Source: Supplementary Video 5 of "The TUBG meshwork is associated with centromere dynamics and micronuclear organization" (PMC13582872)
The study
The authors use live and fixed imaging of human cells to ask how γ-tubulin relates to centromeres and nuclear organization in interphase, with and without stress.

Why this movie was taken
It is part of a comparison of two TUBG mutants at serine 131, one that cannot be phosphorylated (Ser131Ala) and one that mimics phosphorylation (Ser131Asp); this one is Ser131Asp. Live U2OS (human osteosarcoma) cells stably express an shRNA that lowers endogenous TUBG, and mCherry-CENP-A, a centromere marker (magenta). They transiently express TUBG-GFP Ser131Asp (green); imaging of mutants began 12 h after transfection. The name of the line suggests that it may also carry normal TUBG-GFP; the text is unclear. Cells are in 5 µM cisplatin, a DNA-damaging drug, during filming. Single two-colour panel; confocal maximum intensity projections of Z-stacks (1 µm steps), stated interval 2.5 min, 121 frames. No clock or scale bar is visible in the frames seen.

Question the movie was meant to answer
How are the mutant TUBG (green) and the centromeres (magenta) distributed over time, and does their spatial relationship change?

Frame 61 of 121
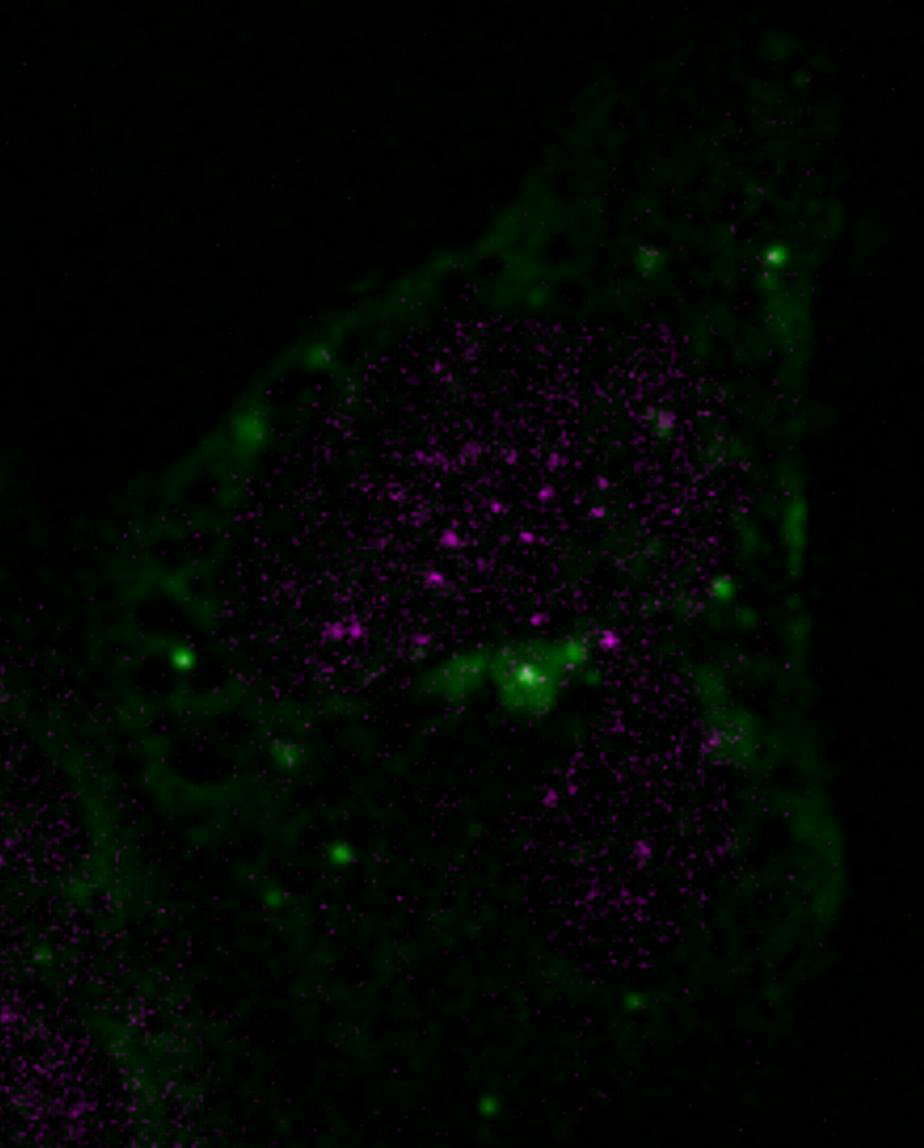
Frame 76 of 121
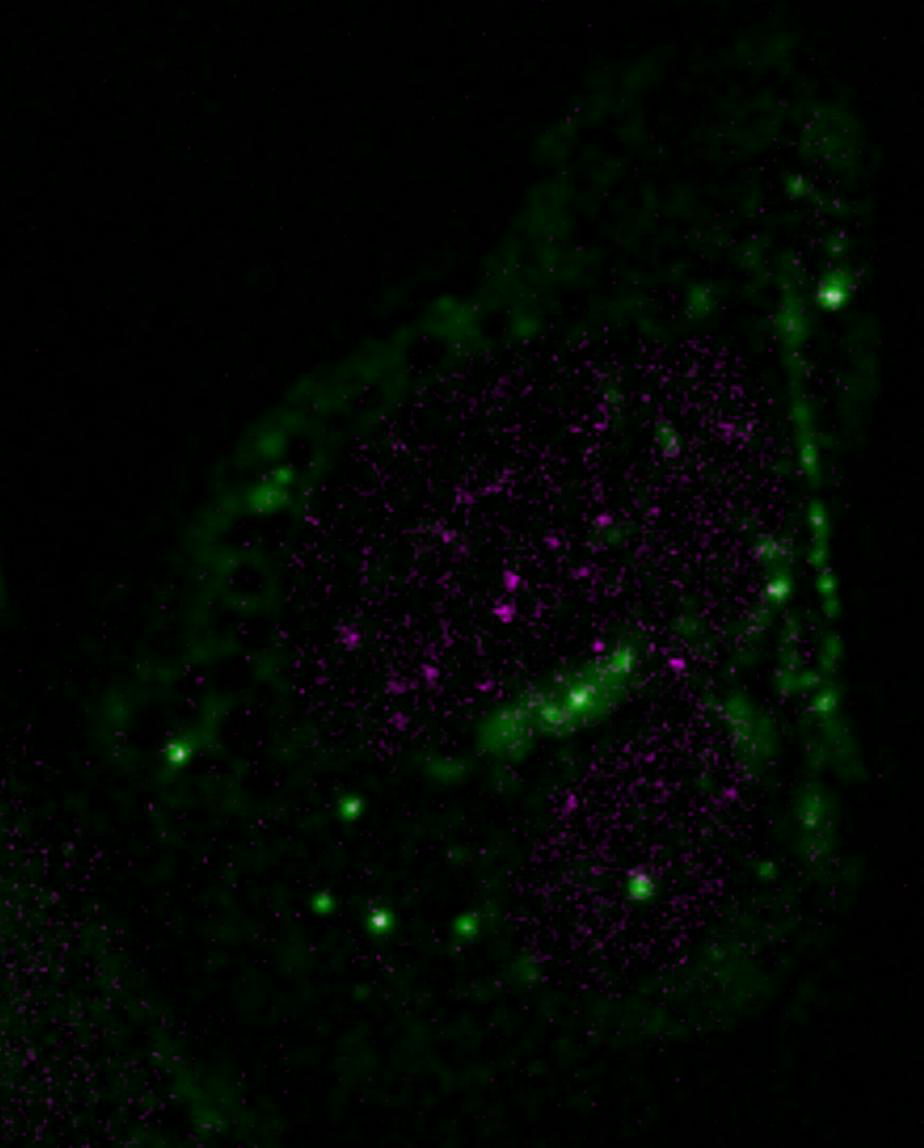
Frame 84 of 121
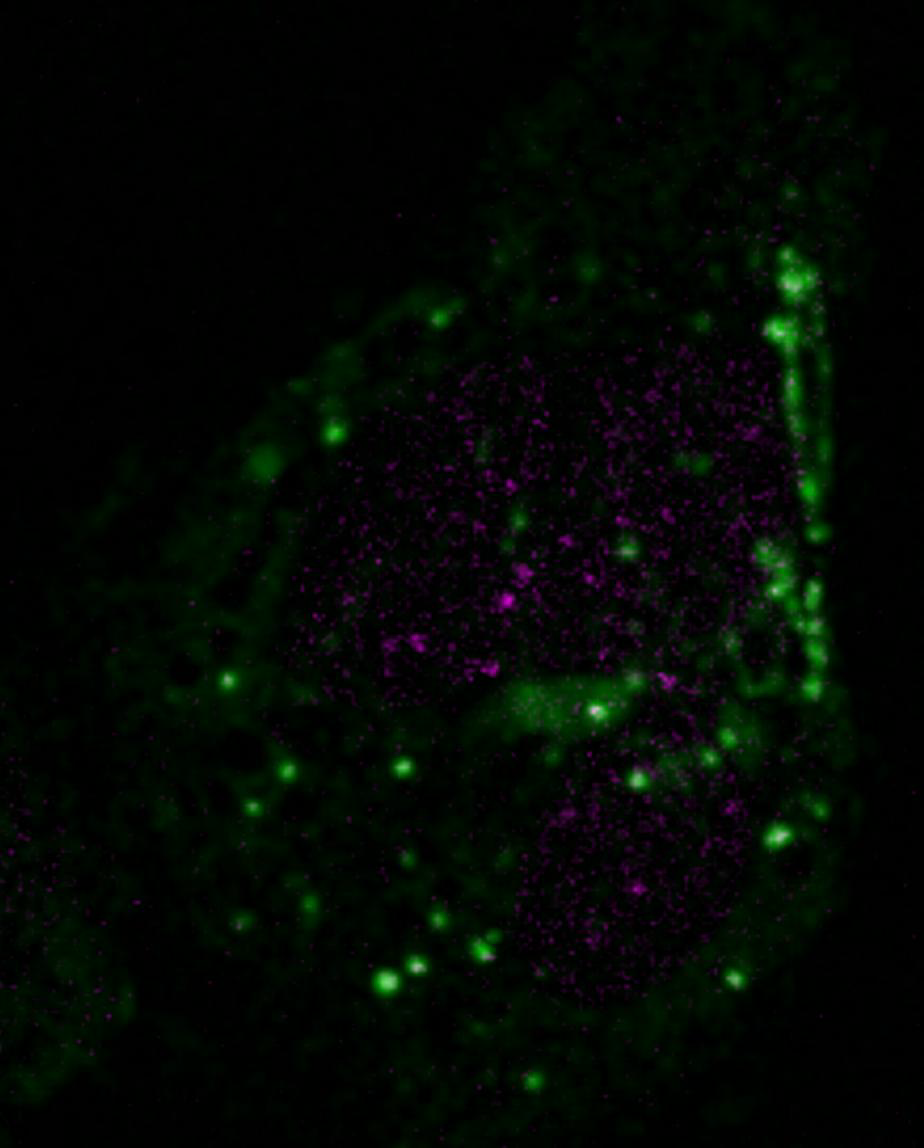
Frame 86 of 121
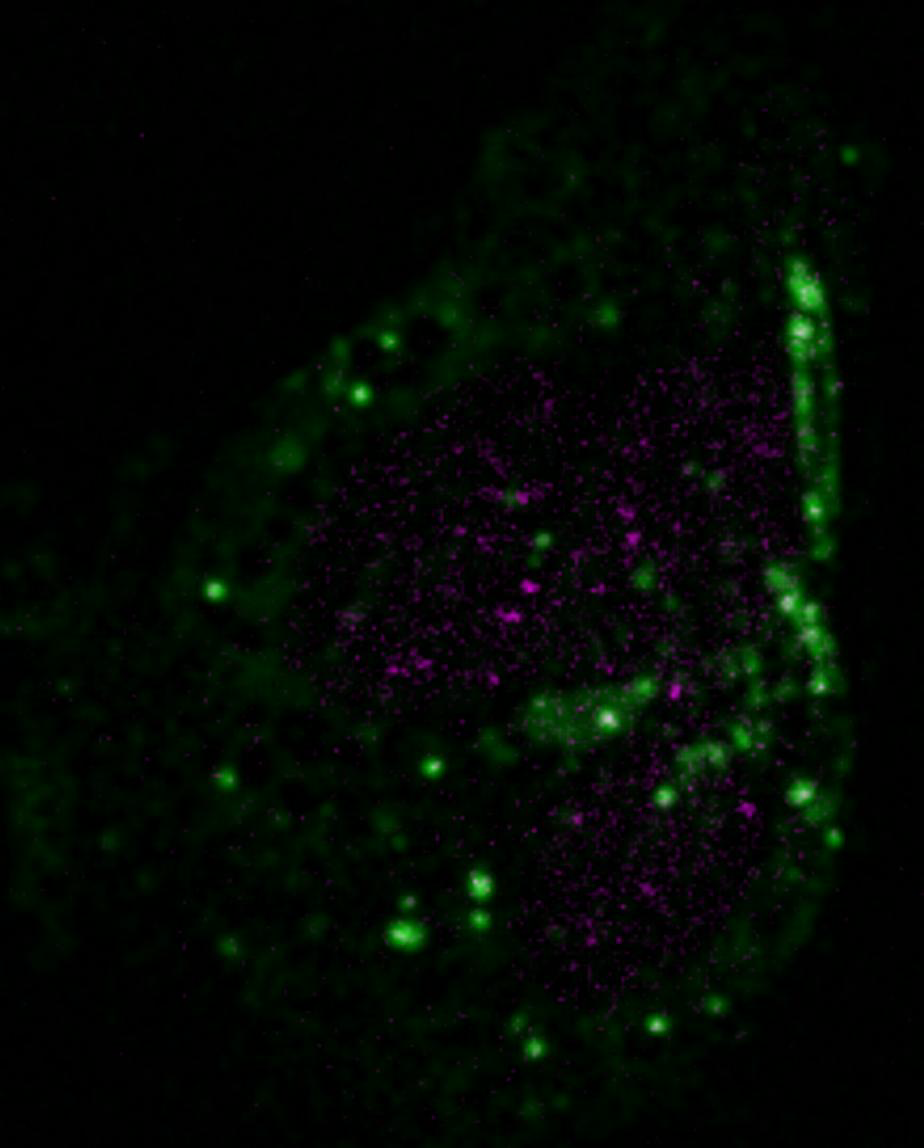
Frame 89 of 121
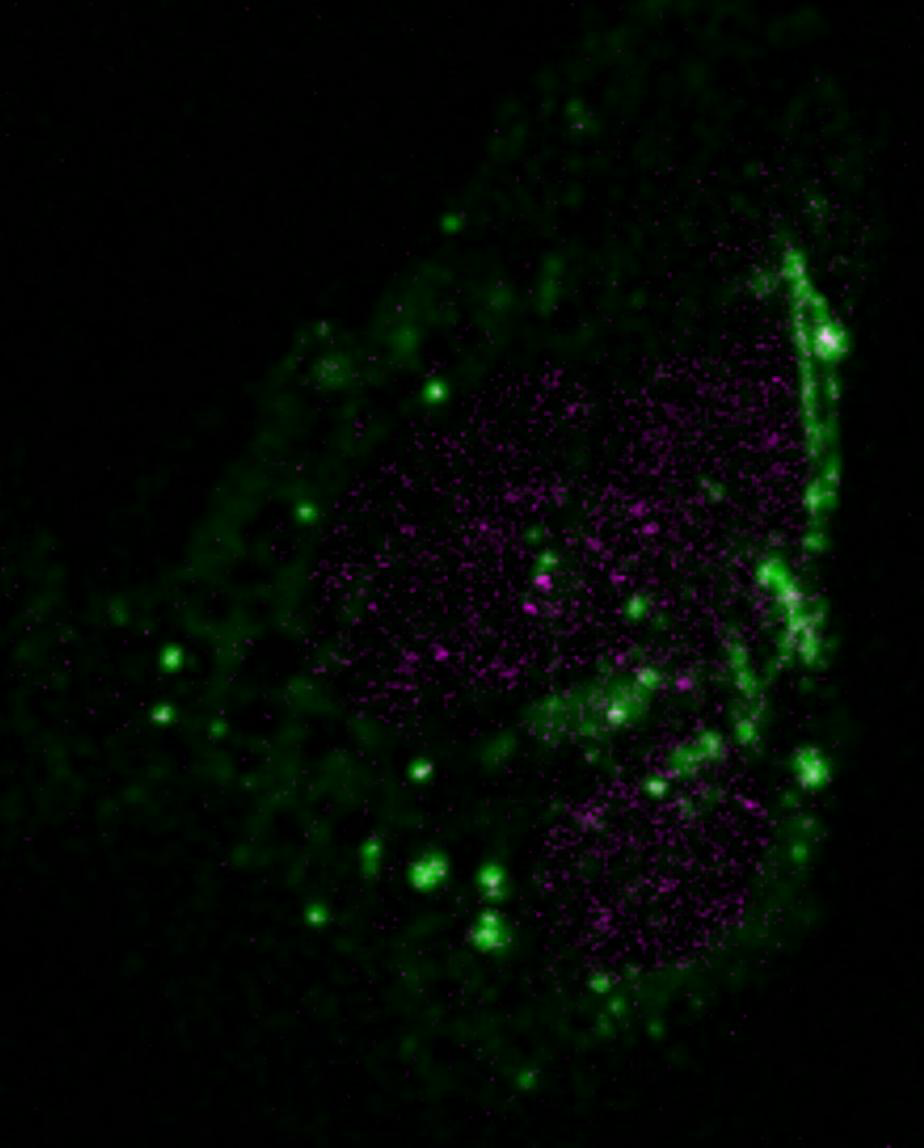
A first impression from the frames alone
Paired beaded TUBG strands assemble alongside the nucleus and disappear within about two hours. Seen: a short marginal segment becomes a beaded line, then two nearly parallel strands that converge at their upper end. They are strongest around frames 89-92 and reduced to patches by 108. From about frame 89 the adjacent nuclear edge looks straight and follows the strands. The notes cover the strands, but not this shared contour. Established: gamma-tubulin can form cytosolic gamma-tubules and thinner strings, and has been linked to mitochondria in other work. Inference: the pair could be filaments, the two walls of a flattened tube or fold, or TUBG beads on cytoskeletal bundles or a long mitochondrion. A structure bearing on the nucleus is possible, but the nucleus may simply press cytoplasm into a narrow sheet against the margin.

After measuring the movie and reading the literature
Gamma-tubulin lines briefly flank a flattening nucleus
In one cisplatin-treated cell, a beaded line of mutant gamma-tubulin formed beside the nucleus, was joined by a second parallel line and faded within about two hours, while the nearby nuclear edge, already losing its curve before it met the line, became nearly straight.

In 1 of 1 analysed cell the strands are real; what they are, and whether they act on the nucleus, is untested. The movie has no membrane, mitochondrial, microtubule or lamin marker, no Z-stack and no second usable Ser131Asp cell.

In the cytoplasm between the main nuclear lobe and the straight right margin, a faint green segment appears at about frames 59-63, grows into a beaded line by 70-75 and runs along much of the cell's side by 80. A close second line follows on its outer side: an averaged profile shows two peaks in 0 of 7 sampled frames at 72-84, 6 of 6 at 86-96 and 1 of 7 at 98-110, 18-24 px apart. A single strand is 14-20 px wide, so the pair is barely resolved, and only up to 13 of 30 individual rows show it. Wider-spaced features at 66-70, and an inner branch lower down, complicate a simple 'one line, then two'. Bright area falls about fourfold from frame 91 to 109, so at the stated interval the episode lasts about two hours. A registration jump at 100>101 does not remove the strands.

The line formed while the nucleus was still 21-43 px away. The gap closed at about frame 80, not 89, and both sides closed it: from 76 to 80 the nuclear edge moved out about 20 px and the line in about 15 px. The edge was already losing its curve before contact and stayed nearly straight at 104-114 as strands faded. This weakens the idea that strands hold the nucleus flat, without excluding it. Confinement by the margin is my preferred alternative, but only evenly so: the measured margin distance widens again after 110, where edge fits are poor.

The supplementary entry and the Fig. 6b caption say this movie shows Ser131Asp gamma-tubules, so TUBG bundles are the likeliest identity. A long organelle coated with TUBG remains possible; gamma-tubulin on mitochondrial membranes is published.

None of 5 other movies shows the pair, but only 1, the Ser131Ala cell, is a fair comparison; the other Ser131Asp movie is too magnified. Fig. 6b itself could not be opened and may show these very strands. The passages read do not mention pairing, disassembly or the nuclear contour. Parallel gamma-tubulin filaments and robust perinuclear fibres are known at other scales or in other cells. This is a clear instance of a known structure in one cell, with modest new detail.

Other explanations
1. TUBG on the two sides or surface of a long mitochondrion, ER tubule or membrane fold (about 25%). For: spacing of 18-24 px, convergence at the ends, published gamma-tubulin on mitochondrial membranes (PMC6123723). Against: in the window the line is single in 7 of 7 sampled frames at 72-84, before the second peak; but a pair closer than the resolution could have been hidden then.
2. Cytoplasm squeezed between nucleus and cortex, its faces appearing as lines (about 10%). For: inner line 4-5 px from the edge at 86-98. Against: the line formed while the gap was wide, and strand peaks (96-100) are over ten times the cytoplasmic median (7-8) in display units. Lines fade while the margin distance is still narrow only up to about 108; later distances are unreliable.
3. Puncta aligned only by projection (about 5%). Against: aligned over tens of frames. Z-stack not available, so not excluded.
4. Focus or stage artefact for the disappearance (<5%). For: jump at 100>101. Against: strands survive it and fade over about ten frames.
5. Strands press the nucleus flat (about 15-20%, separate from identity, so it can coexist with any of the above). For: 4-5 px contact, shared contour, and the line itself moved in about 15 px as the gap closed. Against: flattening starts before contact and does not reverse as strands fade; a delayed relaxation would escape this test.

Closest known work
Nearest: PMC13582872 (source, opened at passages): same movie, gamma-tubules of this mutant reported. Left as new: the close pairing, its time course and the order relative to nuclear flattening, in 1 cell, and only if Fig. 6b does not show them.
PMC8066788 (opened at keywords): review; gamma-tubulin filaments with double parallel protofilaments and near-parallel bundles, including from U2OS, at nanometre scale by EM; robust rod-like perinuclear fibres in non-dividing Arabidopsis cells, similar ones in mammalian cells. Differs: light-microscope-scale pair, live course.
PMC7690915 (opened at keywords): review; gamma-tubules are dynamic in size and location and can emanate from centrosomes; gamma-tubulin affects nuclear architecture. No paired gamma-tubules beside a flattened nucleus in the passages read.
PMC6123723 (opened at keywords): gamma-strings on mitochondrial membranes and DNA; basis for rival 1.
PMC11862694, PMC8219688, PMC6468392: search openings only, not opened.

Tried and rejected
Frame 100>101 jump as cause of disappearance: rejected, strands persist to about 106. Saturation: none in sampled frames. Locating video 6 inside this movie by template matching: no consistent scale or position, inconclusive, with no positive control. First nuclear-edge measure broke where green masked red; replaced by a robust fit, still noisy. Strand sag in a check mixes inner and outer ridges and was not used. My first draft said the nucleus moved to the line; the numbers show the line also moved inward, so this was withdrawn. Physical lengths not given: no scale bar and Fig. 6 not viewable. Videos 1, 3, 6 and 7 as strand-free controls: rejected as not comparable.

